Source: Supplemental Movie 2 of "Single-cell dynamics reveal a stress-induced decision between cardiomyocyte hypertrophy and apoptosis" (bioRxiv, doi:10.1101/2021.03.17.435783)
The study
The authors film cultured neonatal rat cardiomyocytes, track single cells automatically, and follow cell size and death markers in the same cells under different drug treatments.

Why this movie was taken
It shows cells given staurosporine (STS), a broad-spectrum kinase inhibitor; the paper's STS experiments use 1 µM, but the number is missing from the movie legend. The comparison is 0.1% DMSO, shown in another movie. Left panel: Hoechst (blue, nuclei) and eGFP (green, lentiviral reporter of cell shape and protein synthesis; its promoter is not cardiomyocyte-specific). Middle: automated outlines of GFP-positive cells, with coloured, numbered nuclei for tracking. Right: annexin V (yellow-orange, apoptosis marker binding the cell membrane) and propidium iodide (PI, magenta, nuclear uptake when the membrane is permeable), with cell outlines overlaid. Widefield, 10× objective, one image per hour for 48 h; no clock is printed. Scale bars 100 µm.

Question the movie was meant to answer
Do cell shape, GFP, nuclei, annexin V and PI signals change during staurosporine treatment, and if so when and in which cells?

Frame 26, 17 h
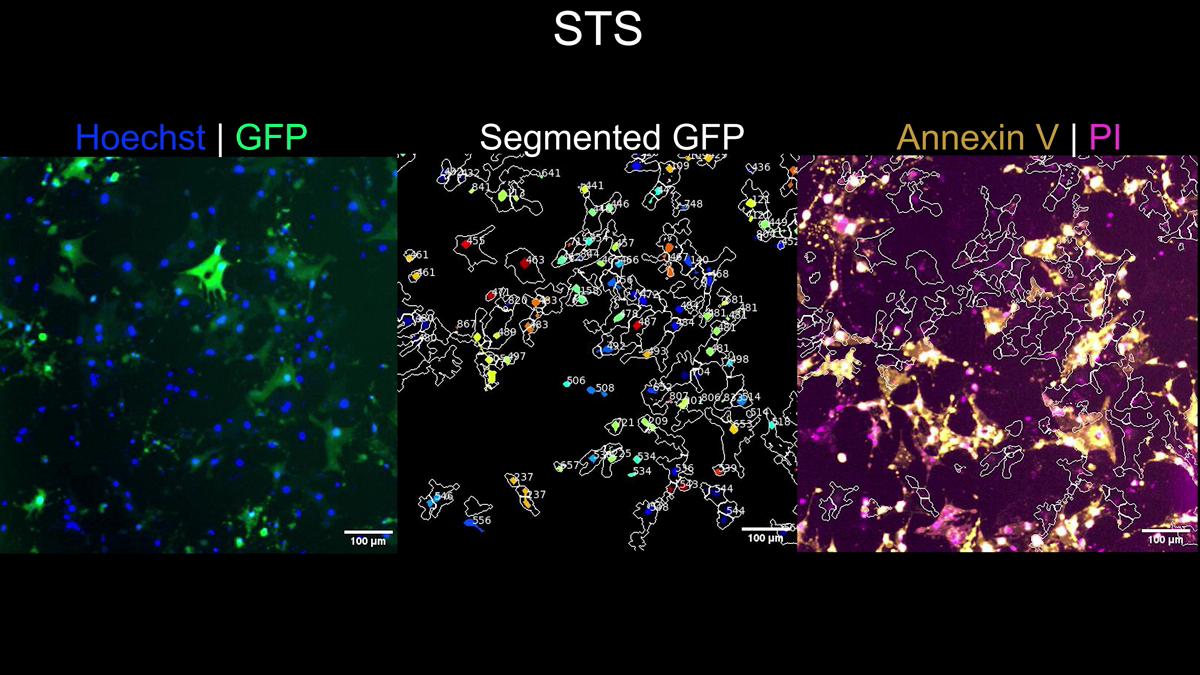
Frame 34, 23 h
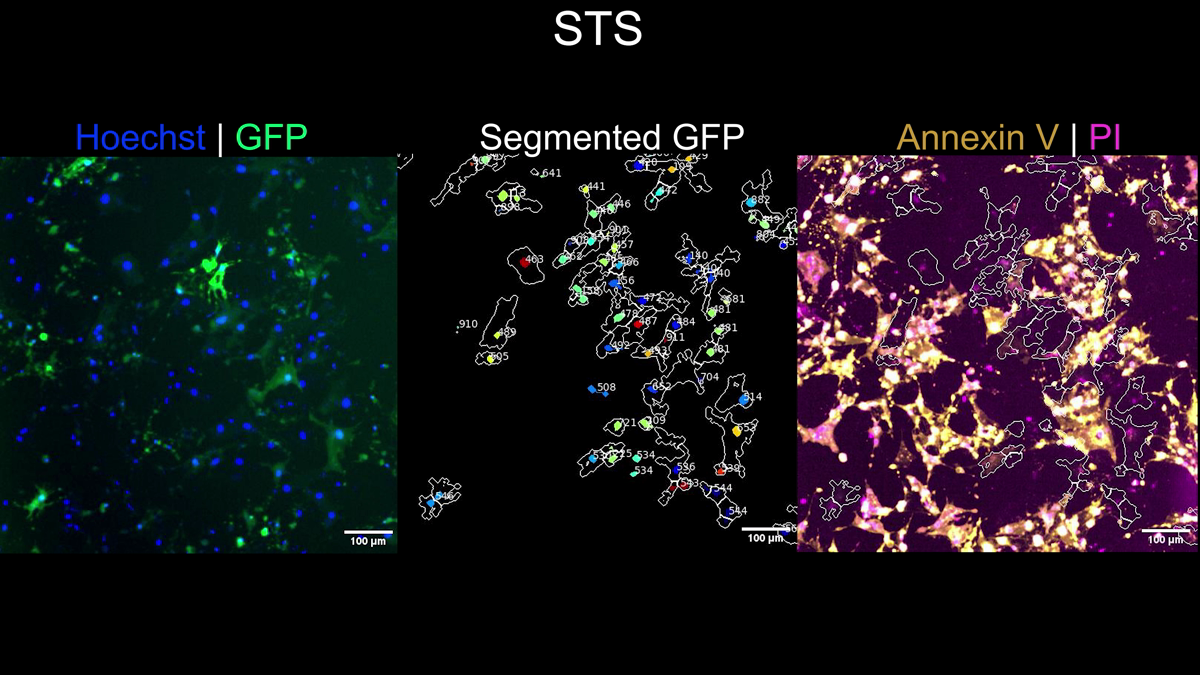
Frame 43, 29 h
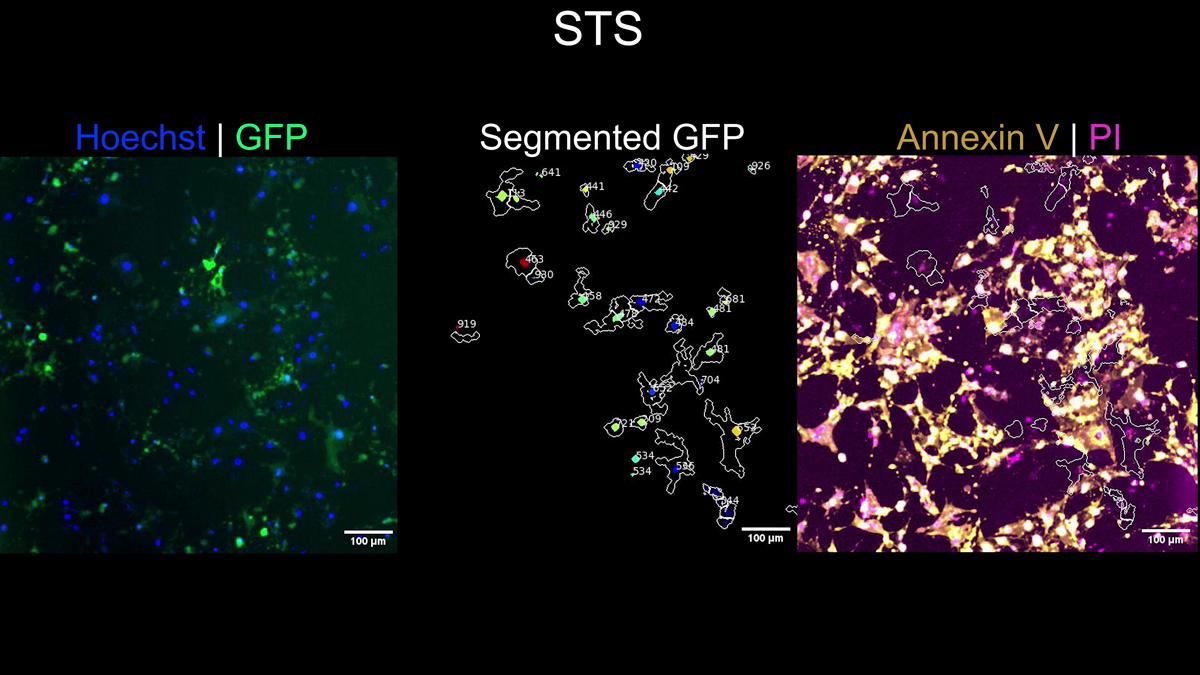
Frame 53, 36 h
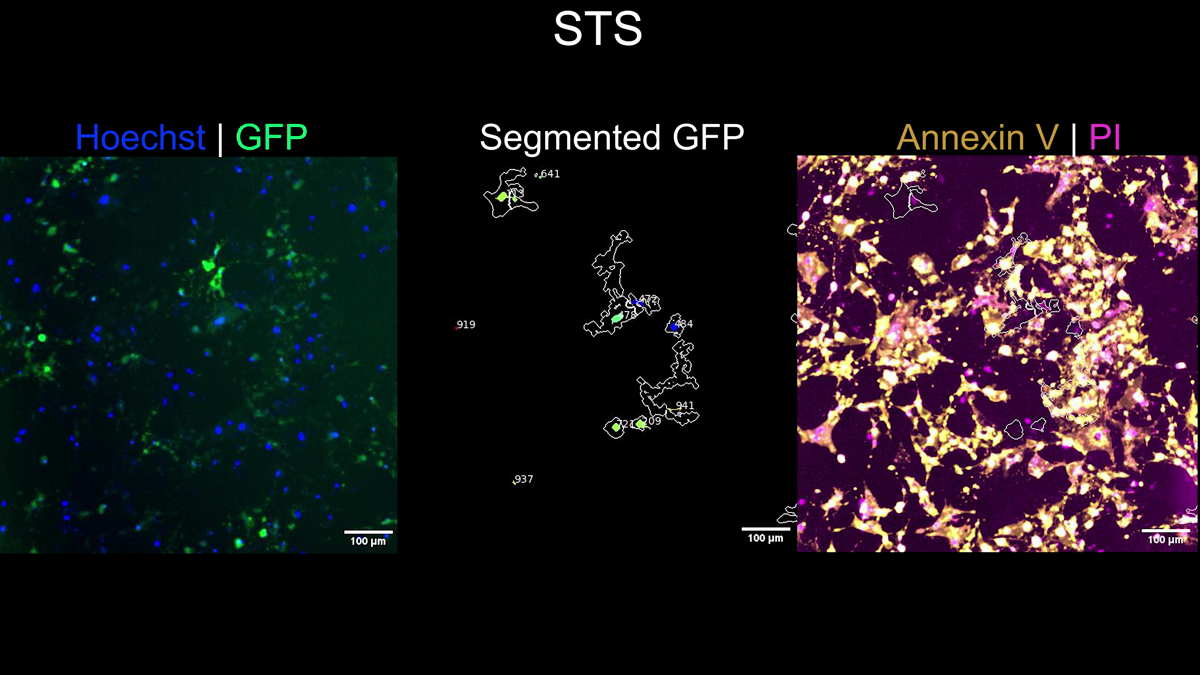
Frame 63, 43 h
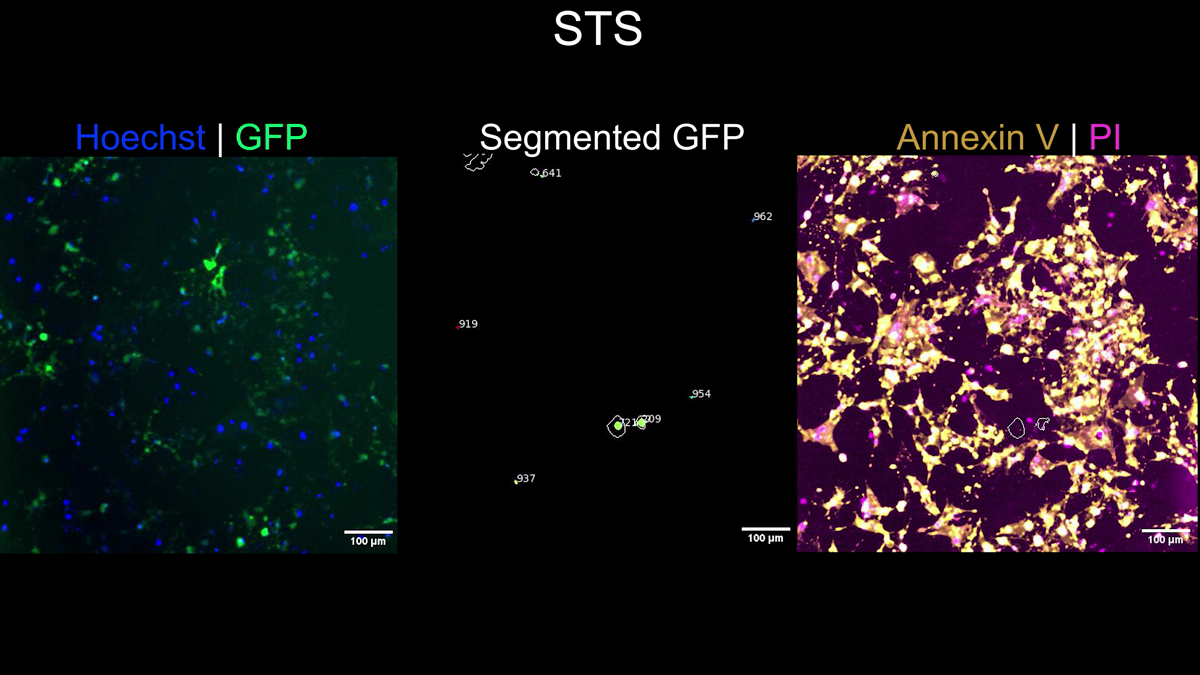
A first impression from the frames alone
A PI-led form of death, more common among late-dying cells. Seen: several cells first appear mainly PI-coloured or pink, and annexin V becomes strong later or stays modest. The lower-left cell is unmarked at 16 h, diffusely PI-positive at 17 h and broadly pink at 19 h. An upper-right elongated cell appears as a PI-rich streak at 30-31 h and gains annexin V afterwards. The upper-left pair and the last patch also appear pink. Many cells dying at 6-13 h instead show annexin V first, often while still spread. Established: annexin V before PI fits apoptosis with a late membrane failure, while PI first or together fits primary necrosis or very rapid secondary necrosis. Inference: prolonged kinase inhibition may push survivors toward a lytic route, for example as ATP falls or if caspase execution fails. The trend is not strict: pink cells also appear at 10-13 h, and the rounded cell at 30 h shows annexin V at onset. Falling free annexin V could also mimic it.

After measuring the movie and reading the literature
Late-dying heart cells often lose annexin's lead
In one field of heart-muscle cultures given staurosporine, annexin V labelling came before membrane leakage in 20 of 30 measurable death events in the first 16 hours but in only 13 of 51 from 17 hours on, when most events showed both at once and 11 of 51 leaked first.

The tests that would settle the cause (fresh annexin at about 16 h, faster imaging, caspase or necroptosis inhibitors) cannot be run on this movie. What can be settled is the order of two events in single dying cells.

In ordinary apoptosis, annexin V binds exposed phosphatidylserine while the membrane still excludes PI. Among 81 measurable deaths in this staurosporine field, annexin came first in 20 of 30 before 17 h but in 13 of 51 from 17 h on (p=0.0004). Most late deaths showed both within the same hour; 11 of 51 were PI-first, against 1 of 30 early (p=0.027, weakening to p=0.069 from 18 h). By onset colour, 1 of 51 early and 31 of 66 late events were PI-rich, or 1 of 31 and 19 of 38 after merging neighbours. The named cells are real examples. PI marks rupture, because GFP falls at the same step. A cruder count gave only a weak trend.

The change is a step, not a slope: after 17 h the annexin lag no longer varies with time. That step coincides with free annexin in the background reaching the display floor, and cells rupturing at 17 h still show a normal nuclear prelude. Both favour a labelling shortage. Against it, late annexin-first cells brighten as fast and as far as early ones, in the same hours, and nuclear shrinkage, which needs no annexin, leads rupture by a median 2 h early but 1 h in later cells (clusters p about 0.01). This nuclear shortening explains only part of the shift, and it does not clearly separate late PI-rich from late annexin-first events.

I therefore favour rapid secondary necrosis in late-dying cells at about 40%, annexin shortage at about 30% and a separate lytic route at about 15%. The first reader's proposed route is neither shown nor excluded.

Other movies cannot test the time contrast. PI-rich late events are common in 100 µM isoproterenol (36/46) and phenylephrine (7/14) but rare in 10 µM isoproterenol (1/14), so they are not specific to staurosporine.

The paper calls the staurosporine lag consistent with apoptosis only, yet its Fig 2D shows a lag peaking near zero with a PI-first tail. Staurosporine at this dose already causes annexin-negative death in rat astrocytes. What is left as new is the dependence on time of death, in one compressed field. Plotting the authors' per-cell lag against death time would test the pattern at once.

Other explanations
1. Less free annexin delays the A5 signal (about 30% as main cause; plausible contributor to the leading account). For: background A5 falls 31 to 1.5 by about 17 h, when the step occurs; the 17 h cells have a normal nuclear lead but no A5 lead; PI-rich events plateau lower (142 vs 167). Against: late A5-led events rise as fast (122 and 112 at 17-25 h vs 94-108 before; 93, n=6, after 25 h) with the same plateau, and occur in the same hours as PI-rich ones; A5 rise after rupture shows no trend with time (rho -0.12, p=0.49, n=33, but only 3 early events); backgrounds also fall in DMSO and 10 µM ISO; 10 µM ISO late events are 1/14 PI-rich. Caveat: A5-led events are selected for good labelling.

2. Separate primary necrosis or necroptosis, the first reader's lytic route (about 15%). For: 11/51 late events PI-first; no nuclear lead of 1 h or more in about 42-46% of late PI-rich events; A5 near zero at GFP loss. Against: the rest do show a nuclear prelude; A5 follows within hours. Hourly sampling and the strong-A5 requirement limit this test.

3. Cell type or selection: late deaths are another population (about 8%). PI share is not related to prior GFP (rho -0.10, p=0.3) or patch area (0.12, p=0.18) at the main setting; at one lower threshold GFP was weakly related (rho -0.24, p=0.02). Alpha-actinin is absent from the movie.

4. Local spread or disturbance at 17 h (about 4% as whole cause). Real for that hour; the early-late contrast survives its removal.

5. Display, bleed-through or drift (about 3%). GFP loss at the PI step, leak coefficients varied, drift under 1 px after the first interval.

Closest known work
Nearest: PMC3572888 (opened, passages). Rat astrocytes; 10^-6 M staurosporine raised annexin-negative, 7-AAD-positive death (29% vs 6%), about halved by necrostatin-1 and unchanged by zVAD. Same: staurosporine at this dose gives dye-positive death without annexin. Differs: dose, not time of death; flow cytometry endpoint; other cell type.

PMC3409216 (opened, passages): U937; staurosporine apoptosis ends in secondary necrosis, and with caspases blocked becomes RIPK1/MLKL-dependent necrosis. Differs: needs an inhibitor; no single-cell order.

PMC2376787 (opened, passages): breast lines; more secondary necrosis with time by Hoechst/PI. Differs: population endpoint, not the lag in late-dying cells.

Source preprint (opened): lag distribution near zero with a PI-first tail (Fig 2D).

PMC5216131, PMC12697764, PMC8720079 (search openings only): gasdermin E and secondary necrosis; possible mechanisms.

Left as new: only that annexin's lead depends on when the cell dies (20/30 vs 13/51 events, one field).

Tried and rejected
- Gradual shortening with survival time: rejected for the A5 lag; within 17 h and later there is no trend (rho -0.01, p=0.93).
- 'Only the 17 h burst': removed, early-late contrast stays.
- Focus, drift or splice at 17 h: none found; the missing image is near 9 h.
- PI colour as bleed-through: GFP is lost at the same step.
- Simple annexin exhaustion: late A5-led events label as fast and as brightly, but not excluded.
- Fixed discs on initial nuclei: contaminated by debris and neighbours; weak trend only.
- First-pass leak coefficients for PE and 10 µM ISO unreliable.
- Six searches run; four general ones found nothing on lag against time of death. That does not establish absence from print.

